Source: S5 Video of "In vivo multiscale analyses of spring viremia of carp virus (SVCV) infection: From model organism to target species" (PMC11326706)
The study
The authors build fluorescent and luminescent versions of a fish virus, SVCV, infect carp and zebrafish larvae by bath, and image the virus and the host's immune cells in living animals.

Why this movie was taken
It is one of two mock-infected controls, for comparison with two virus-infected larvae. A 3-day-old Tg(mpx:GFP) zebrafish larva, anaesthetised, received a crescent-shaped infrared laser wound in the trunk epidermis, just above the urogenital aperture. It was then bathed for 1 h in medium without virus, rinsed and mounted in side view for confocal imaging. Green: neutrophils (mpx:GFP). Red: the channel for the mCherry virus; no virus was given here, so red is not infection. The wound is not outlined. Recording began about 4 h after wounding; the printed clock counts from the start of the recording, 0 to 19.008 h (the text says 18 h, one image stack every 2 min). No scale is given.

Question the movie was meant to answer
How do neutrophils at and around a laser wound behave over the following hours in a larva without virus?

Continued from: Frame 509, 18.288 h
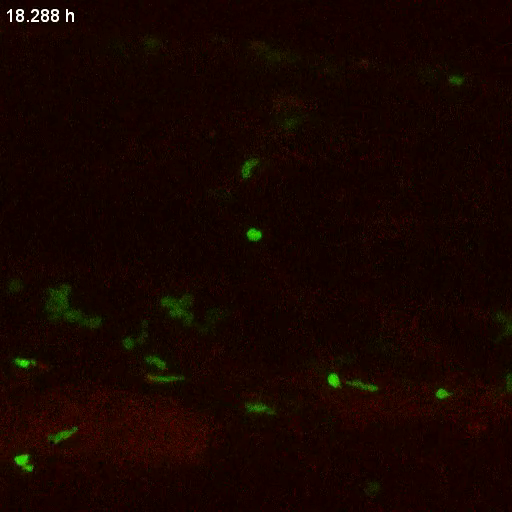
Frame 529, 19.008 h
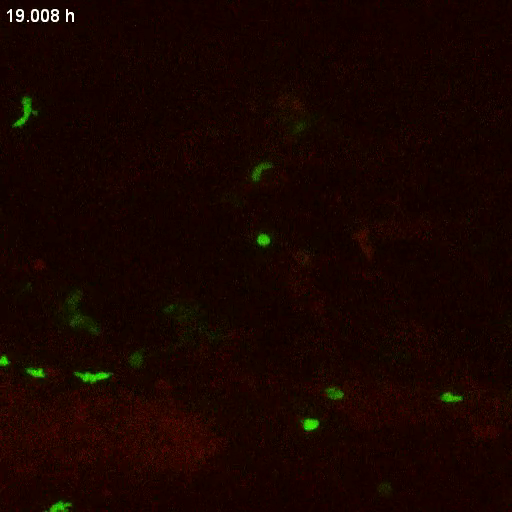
The wound response ends this recording as routine surveillance: about 23 h after injury, neutrophils still crawl through the surrounding tissue but none re-form the crowd. Above the yolk extension, a bright neutrophil crawls tailward to the fixed autofluorescent spot near 18.54 h, then turns headward and leaves the spot behind, which supports contact over carried cargo. Two others leave headward and tailward.

Along the ventral tail, a rounded and a slender neutrophil meet; one then moves ventrally and halts while the other keeps the post. The mover is probably the rounded cell, so contact may mobilise it, though identities blur where they touch. The anchored cell and its neighbour remain.

An autofluorescent patch tailward of them reappears from about 18.5 h, untouched by neutrophils. Its rod shape and position fit the earlier tailward patch, so that patch had probably only left the imaged depth and the damaged material remains. Another such shift probably dims the broad resting bodies at the very end.

In this larva, then, neutrophils almost completely leave the wound without virus while many remain bright and motile. How fast an uninfected crowd clears may vary between larvae, so this is one baseline rather than a general rule.

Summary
Neutrophils answer tissue damage by crawling in, being held by local signals and later being released. Other zebrafish work implicates hydrogen peroxide, chemokines and LTB4, none measured here; one study finds that Cxcr1 promotes clustering and Cxcr2 the exploratory motion that disperses it (PMC6856356). Recruitment was already advanced at 0 h, about 4 h after wounding: twenty or more neutrophils lay in a curved band at the probable wound. The crowd grew by about 15% in area to a maximum near 1.5 to 1.9 h, with arrivals, departures and returns throughout. Its two foci then emptied in sequence. The tailward clump lost about a third of its area by 3.1 h and over half by 5.3 h. The headward knot, repeatedly tightening and loosening, fluctuated but still held until about 6.1 h, then lost two fifths within half an hour. By 8.8 h little more than a tenth of the crowd's area remained, while many neutrophils nearby stayed bright and motile. Dispersal therefore probably explains more than death, although the surroundings did not gain a matching number of cells. Later visits, as at 11.16 h and about 14 h, did not rebuild the crowd. By 19 h neutrophils mainly patrolled the ventral tail and yolk extension region. Single-time-point trails throughout suggest circulating cells.

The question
In this larva without virus, neutrophils are retained in a wound crowd with continuous exchange, begin net loss at the tailward clump about 7 h after injury, and have largely left by about 13 h; later visits are transient. Frames at 0 and 1.872 h show the full crowd, 3.096 and 5.256 h the thinning tailward clump, 6.480 h the headward loss, and 8.784 and 19.008 h dispersal. This timing resembles tail-fin wounds, where neutrophils leave from around 8 h in a way better described by random spread than by repulsion (PMC3413999). The movie answers partly. Crowd behaviour is clear, but recruitment began before recording, the wound is unmarked, and area is not a cell count. Reverse migration, patrolling, shedding and death cannot be fully separated, and depth shifts weaken late counts. Clearance also varies: the study's other mock larva started with a much larger crowd and kept about half of its wound-area signal at 19 h. One larva therefore cannot show what infection changes.

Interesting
1. One neutrophil below the band stays nearly in place all movie. It crawls only about one and a half diameters near 4.6 to 5.0 h and one more near 6.3 h, then turns smooth and round by 6.9 h and stops. Its late displacement equals that of a fixed tissue spot. This could be quiescence or trapping; I am confident of the arrest, not its cause. Photoconversion, an F-actin reporter and a death dye would test it.

2. An autofluorescent patch outlasts the tailward clump, and neutrophils revisit it (three cells at 11.16 h, more near 13.03 to 13.32 h). It slides about two and a half cell diameters between 8 and 14.3 h while the anchored cell hardly moves, so moving skin or an unlabelled phagocyte may carry it. Residual debris may still attract neutrophils; confidence is low to moderate. Spectral imaging, a macrophage reporter and comparison with matched unwounded sites would help.

3. A hollow neutrophil stays recognisable at the headward flank from at least 5.8 h to about 14.4 h, including one excursion near 8 h, with its ring often trailing a crawling front. This favours a long-lived vacuole, possibly of engulfed debris; confidence is moderate for persistence, low for contents. A membrane or phagosome marker and a debris dye would test it.

